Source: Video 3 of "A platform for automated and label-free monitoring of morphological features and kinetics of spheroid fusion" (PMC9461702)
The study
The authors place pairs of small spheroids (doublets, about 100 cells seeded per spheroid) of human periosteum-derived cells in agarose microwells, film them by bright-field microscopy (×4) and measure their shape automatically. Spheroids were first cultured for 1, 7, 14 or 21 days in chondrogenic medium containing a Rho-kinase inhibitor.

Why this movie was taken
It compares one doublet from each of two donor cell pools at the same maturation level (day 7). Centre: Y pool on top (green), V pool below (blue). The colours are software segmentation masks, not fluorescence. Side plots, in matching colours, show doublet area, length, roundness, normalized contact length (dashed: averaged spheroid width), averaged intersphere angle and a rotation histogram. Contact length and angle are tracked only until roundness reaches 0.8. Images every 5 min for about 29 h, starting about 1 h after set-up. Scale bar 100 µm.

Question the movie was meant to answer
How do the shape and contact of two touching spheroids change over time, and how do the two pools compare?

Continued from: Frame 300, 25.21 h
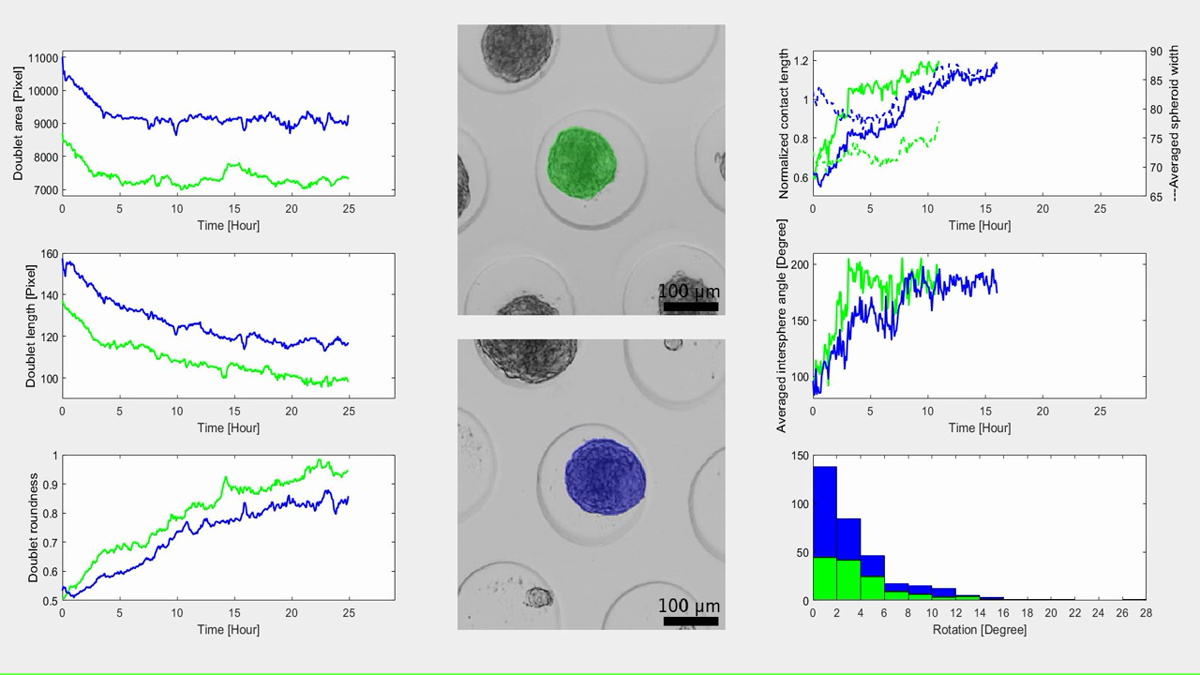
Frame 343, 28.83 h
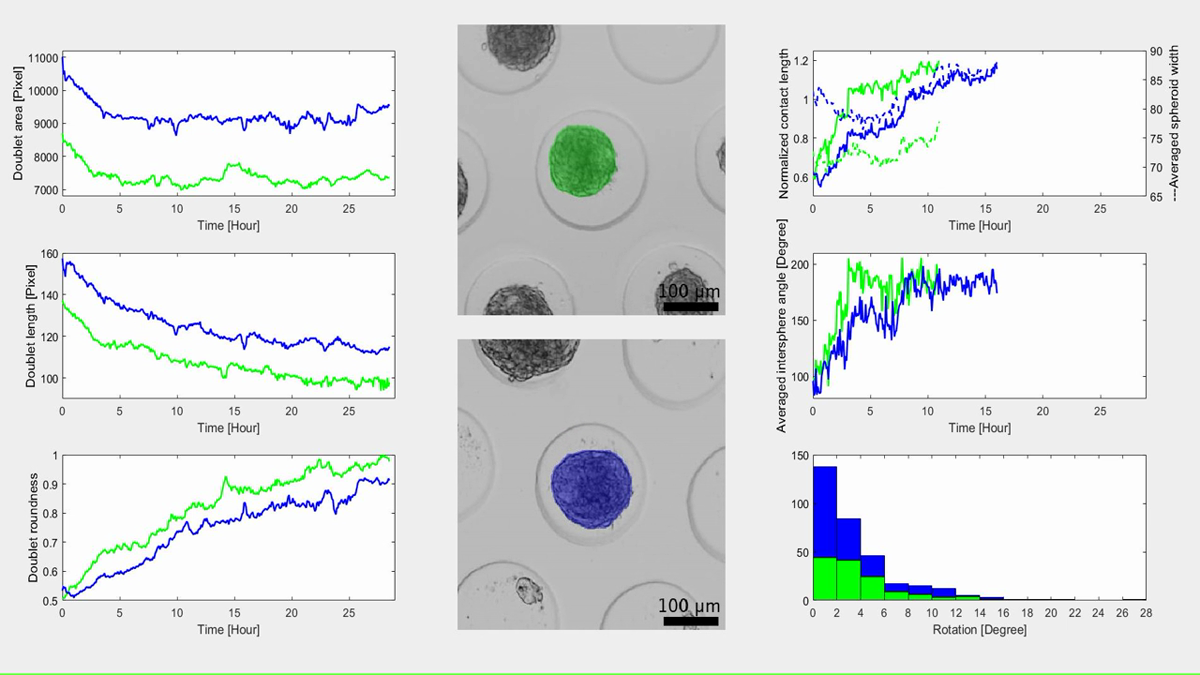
V completes almost a full clockwise turn and moves closer to Y, so its stall near 0.83 was not arrest. It rotates by another 100° or so until about 26 h, making roughly 320° in under three hours, then slows sharply. Its roundness rises from about 0.85 to 0.91, mostly in a quick step as the spin ends, and then holds near 0.9 as its length settles at about 113 pixels. The step also coincides with a roughly 4% area gain and a shoulder of cells coming into profile on one flank, so turning or local bulging probably inflated it. Its persistence suggests that some of the rounding is real. V's outline remains faintly angular.

Y touches nearly 1.0 near 28 h and holds about 0.99 at nearly constant length and area, this time without its earlier large bulge, leaving little curvature difference to drive further flow.

Both doublets have shortened by about 27–28%, so V's deficit is mainly in timing: it holds 0.9 some seven hours after Y. Area losses near 13–15% need no compaction, because merging alone reduces projected area. Slower V relaxation may reflect tension, viscosity, matrix or size, but one pair per donor cannot separate these.

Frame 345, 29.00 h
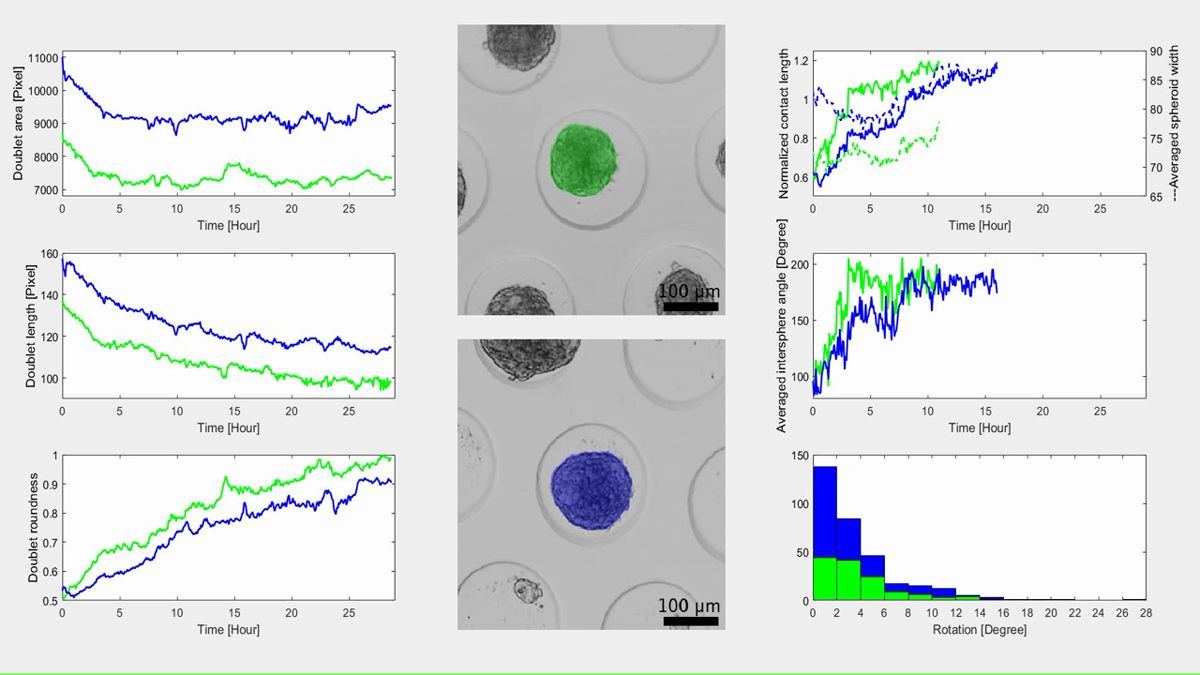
Neither doublet measurably changes shape in these last ten minutes, as expected now that both are fused and any remaining remodelling depends on slow cell rearrangement. Y's roundness stays near 0.99 and V's just above 0.9, and their lengths differ only within the usual scatter. The tissues shift or turn very slightly, and a few cells still fringe Y's flank.

V keeps a flattened face and faint shoulders, so the movie ends before it has fully rounded. Its late rise in area leaves no sign of final compaction. Y's length trace flickers by several pixels, probably because a nearly circular tissue has no well-defined long axis. Y's axis seems to swing widely, yet its cell pattern hardly turns, so an axis-based rotation estimate would now mislead.

For these two doublets, matched culture time did not mean matched kinetics: Y widened its neck and rounded earlier, while V followed the same course more slowly. Donor biology could underlie this, but V's larger size and the single pair per pool leave that open.

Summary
Each doublet is a pair of progenitor-cell microtissues held in non-adhesive agarose, so the cells can pull only on one another. Surface tension, from cadherin adhesion and actomyosin in other spheroid systems, probably drives fusion, while friction and matrix slow it. Both pairs began as two touching lobes with a sharp cleft and roundness just above 0.5. Cells filled the cleft first: measured contact matched averaged spheroid width near 3.0 h in Y, where a loose cell lodged in the notch caused the final jump, and near 8 h in V. Slower rounding followed, with pauses and reversals. Y stalled as a nearly closed-necked oval from about 3.5 to 7.6 h, reached 0.8 roundness near 11 h and ended near 0.99. V reached 0.8 near 16 h and ended just above 0.9, still faintly angular. Both shortened by about 27–28%. Projected area fell mainly in the first 5 h. Both pairs turned as units, and V made almost a full turn between about 23 and 26 h, so some abrupt shape changes probably reflect altered views.

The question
The movie answers the shape question clearly for these two doublets, and the donor question only partly. As the pairs merge, length falls while contact, intersphere angle and roundness rise. Y widens its neck sooner (contact about 0.9 at 2.53 h); V's neck matches averaged width only around 8 h. By 16.27 h Y is near 0.9 roundness and V near 0.8; at 29.00 h both are single tissues, Y the rounder. V's lag varies from about 2 to 7 h. When contact first matches averaged width both have roundness near 0.65, which suggests a similar path at different speeds. V is larger, and one pair per pool cannot isolate a donor effect. In the study's companion movie, V-pool doublets cultured for 1 and 21 days reached 0.8 at about 3.4 and 24 h, so maturation shifted timing more than the gap between pools here.

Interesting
First, area stays flat or rises after 5 h while roundness keeps climbing. An elongated, axially symmetric body rounding at constant volume should lose roughly 12% more projected area. The day-21 V doublet in the companion movie did lose about 9% between 5 and 25 h, close to that expectation. Early compaction followed by flattening, swelling or growth could explain the plateau here. I am confident of the trend, but not of its cause; light-sheet volumes with EdU and matrix staining would test it.

Second, Y pauses just after its notch closes, then resumes. Driving tension may drop with the cleft's curvature, leaving internal rearrangement or matrix remodelling to limit the rate. I am moderately sure of the pause, but one pair cannot show it is general. Replicates, cell tracking and acute changes in Rho-kinase activity or matrix would test this.

Third, both doublets turn by tens of degrees, sometimes in opposite directions, and V spins clockwise by roughly 320° in under three hours. The inner cell pattern moves with the outline, so these are real rotations, and V's largest one comes after its recorded histogram has stopped. Cell traction or fluid motion could do this; I am sure of the turning but unsure of its origin. Comparing live and fixed doublets under identical conditions, with fiducial beads, would separate them.

